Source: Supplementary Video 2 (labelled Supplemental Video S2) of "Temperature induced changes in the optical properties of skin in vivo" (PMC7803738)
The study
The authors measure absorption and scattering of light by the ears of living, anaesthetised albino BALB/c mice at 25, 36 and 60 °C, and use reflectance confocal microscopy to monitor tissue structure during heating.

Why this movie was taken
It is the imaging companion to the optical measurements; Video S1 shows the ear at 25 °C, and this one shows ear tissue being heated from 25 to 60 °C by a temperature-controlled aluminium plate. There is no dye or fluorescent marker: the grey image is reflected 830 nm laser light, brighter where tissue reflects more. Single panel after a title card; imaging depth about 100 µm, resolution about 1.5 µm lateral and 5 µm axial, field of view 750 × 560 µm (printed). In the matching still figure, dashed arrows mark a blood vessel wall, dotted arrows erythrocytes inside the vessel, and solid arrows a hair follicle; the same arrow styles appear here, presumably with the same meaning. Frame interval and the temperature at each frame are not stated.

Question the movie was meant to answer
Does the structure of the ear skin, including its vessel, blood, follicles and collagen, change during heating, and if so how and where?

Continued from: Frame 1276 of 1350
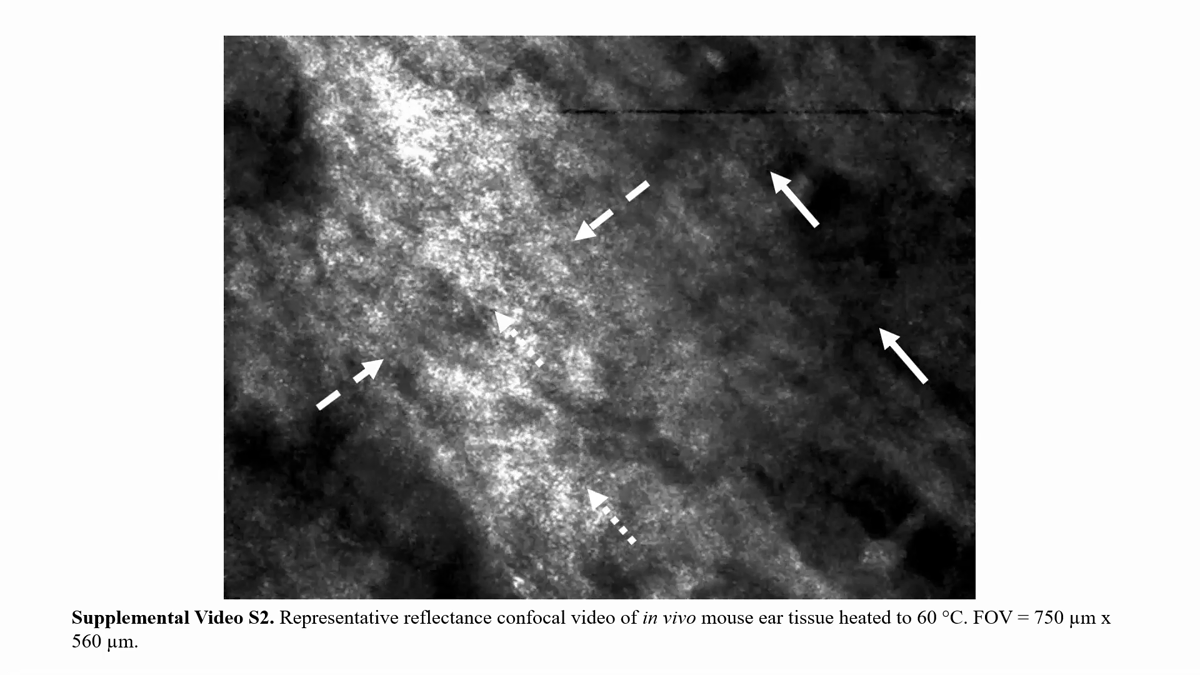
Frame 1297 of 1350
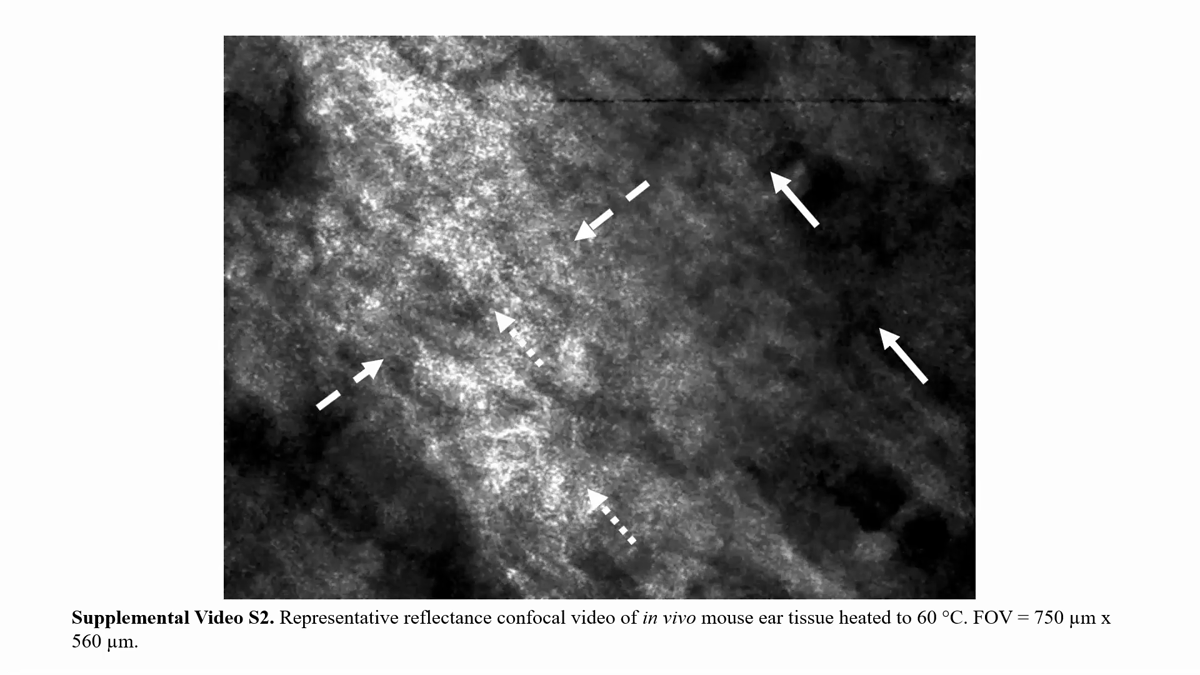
The dermis is slowing toward rest, and the material at the vessel's former position stays fixed within it. The coarse bright patches, the bright oval beyond the upper erythrocyte arrow and the follicle-bearing tissue shift together by only about 10 µm, mostly in the first two-thirds of the interval, as in the tail of whole-ear settling.

The dark gap beside that arrow separates into two spots without clearly widening, and the mesh looks slightly more stranded. A small depth drift probably explains this better than oedema, which should widen the gaps. No patch is visibly replaced as flowing erythrocytes would be, so fixed matrix and stopped, coagulated blood both remain possible. The same changes occurred about 720 frames ago, so this is the replay.

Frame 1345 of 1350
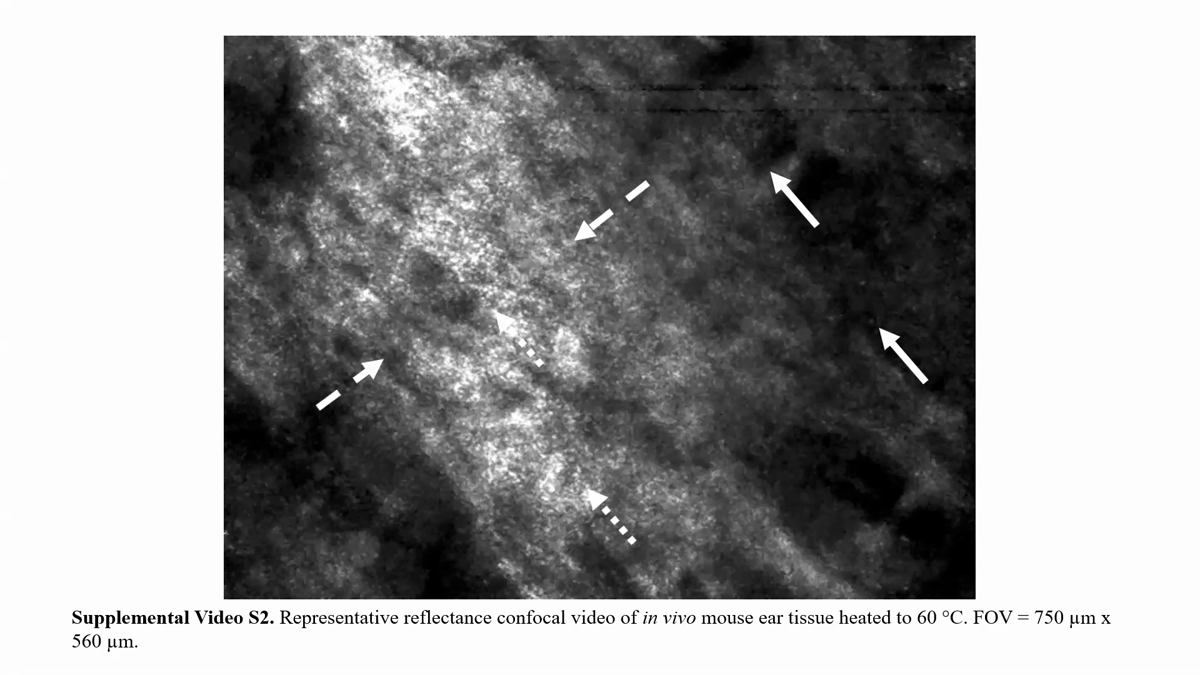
The dermis is almost at rest, and the material where the vessel was seen behaves as a fixed solid to the end. Its coarse bright patches, the bright oval and the gaps beside the upper erythrocyte arrow drift together by about 10 µm or less, keeping their spacing, so neither matrix contraction nor progressive swelling is measurable.

The gaps resolve into two distinct dark pockets in the first half and then persist, and the cleft below the oval becomes easier to trace. The reflecting patch near the lower follicle dims while the upper follicle's core brightens, and the dark ovals stay dark. Such opposite changes again favour a small depth drift over oedema, and they match the pass 720 frames earlier, so this is the replay.

The clip therefore shows one loss of a probably perfused vessel, preceded by sliding of the whole tissue and brightening of its wall and contents. Heat coagulation with stasis is plausible, but without frame temperatures or a depth check, a shift out of focus remains possible.

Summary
Mouse ear dermis combines collagen, follicles and perfused vessels. Reflectance here depends on refractive index differences between matrix, cells and blood. The movie is one short clip of about 36 distinct views, replayed about every 180 frames with the same fine texture (restarts near frames 274, 457, 637, 820, 1000 and 1183), so it shows one response, not several. After the title card, each pass opens with a vessel (frames 79 to about 135, and again from 274): a lumen about 100 µm wide between reflecting walls, with specks that rearrange more than the walls do, as moving erythrocytes would. The whole tissue then slides, accelerating over 25–30 µm, as specks and parts of the wall brighten (before frames 139, 316, 511 and 1237). A coarse, reflecting mesh replaces the vessel as the slide peaks (by frames 139 and 316). The tissue slides tens of micrometres more and slows almost to rest (frames 181–256 and 1276–1345). The mesh keeps its pattern, with no replacement of its coarse patches. Arrows added from about frame 769 sit where they do in the companion movie at 25 °C and fit the open vessel, not the mesh.

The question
The movie answers this partly. Structure in the imaged plane clearly changes: the banded vessel and grainy lumen (frames 274 and 1183) give way to a patchy mesh covering wall and lumen (frames 511, 1159 and 1345), and the dark, follicle-bearing tissue loses some definition. The companion movie shows the same site at 25 °C holding still to about 2 µm with steady brightness, so sliding and brightening belong to the heated preparation. Its lumen is also wider, about 125–130 µm, with thinner walls, so some change may precede the heated clip. Heat damage to wall, blood and collagen, with stasis, is plausible. However, the change coincides with whole-tissue motion and affects neighbouring tissue, so a shift of the 5 µm optical section could explain much of it. Dark landmarks can be followed through the change, which fixes the site but not the depth. Follicles remain partly recognisable, and neither collagen shrinkage beyond a few per cent nor a uniform coagulated haze is evident. In other work, heat shrinkage of vessel walls starts only above about 70–75 °C (PMC12266081), so its absence here is unsurprising. Without frame temperatures or depth scans, cause and threshold cannot be assigned.

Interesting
First, the vessel's contents brighten by up to about 40%, and parts of its wall brighten, before it disappears, without narrowing of the lumen (before frames 316, 511 and 1237). This could be erythrocytes rounding or clumping, since spectrin is disordered by 49–50 °C (PMC6526551), rather than vasoconstriction. Confidence is low to moderate, because the tissue accelerates at the same time and focus drift could mimic it. Depth stacks with labelled erythrocytes and logged temperature would test this.

Second, the mesh holds fixed bright patches and paired dark pockets (frames 1159 and 1345), and the former lumen becomes as steady from view to view as the matrix around it. It may be stopped, coagulated blood, or fixed matrix at another depth. I am confident that its coarse pattern is static, but not of its identity. Second-harmonic imaging of collagen, a plasma dye and later histology would separate these.

Third, the smooth-edged lobules beside the vessel (frame 274) give way to coarse, mesh-like texture, while dark gaps between them persist and slide with the tissue (frames 316 and 511). If the lobules include sebaceous glands or adipocytes, lipid melting or cell damage might alter their reflectance; a slight change of depth is at least as likely. This is speculative, with low confidence; lipid-specific Raman imaging during slow, reversible heating would test it.

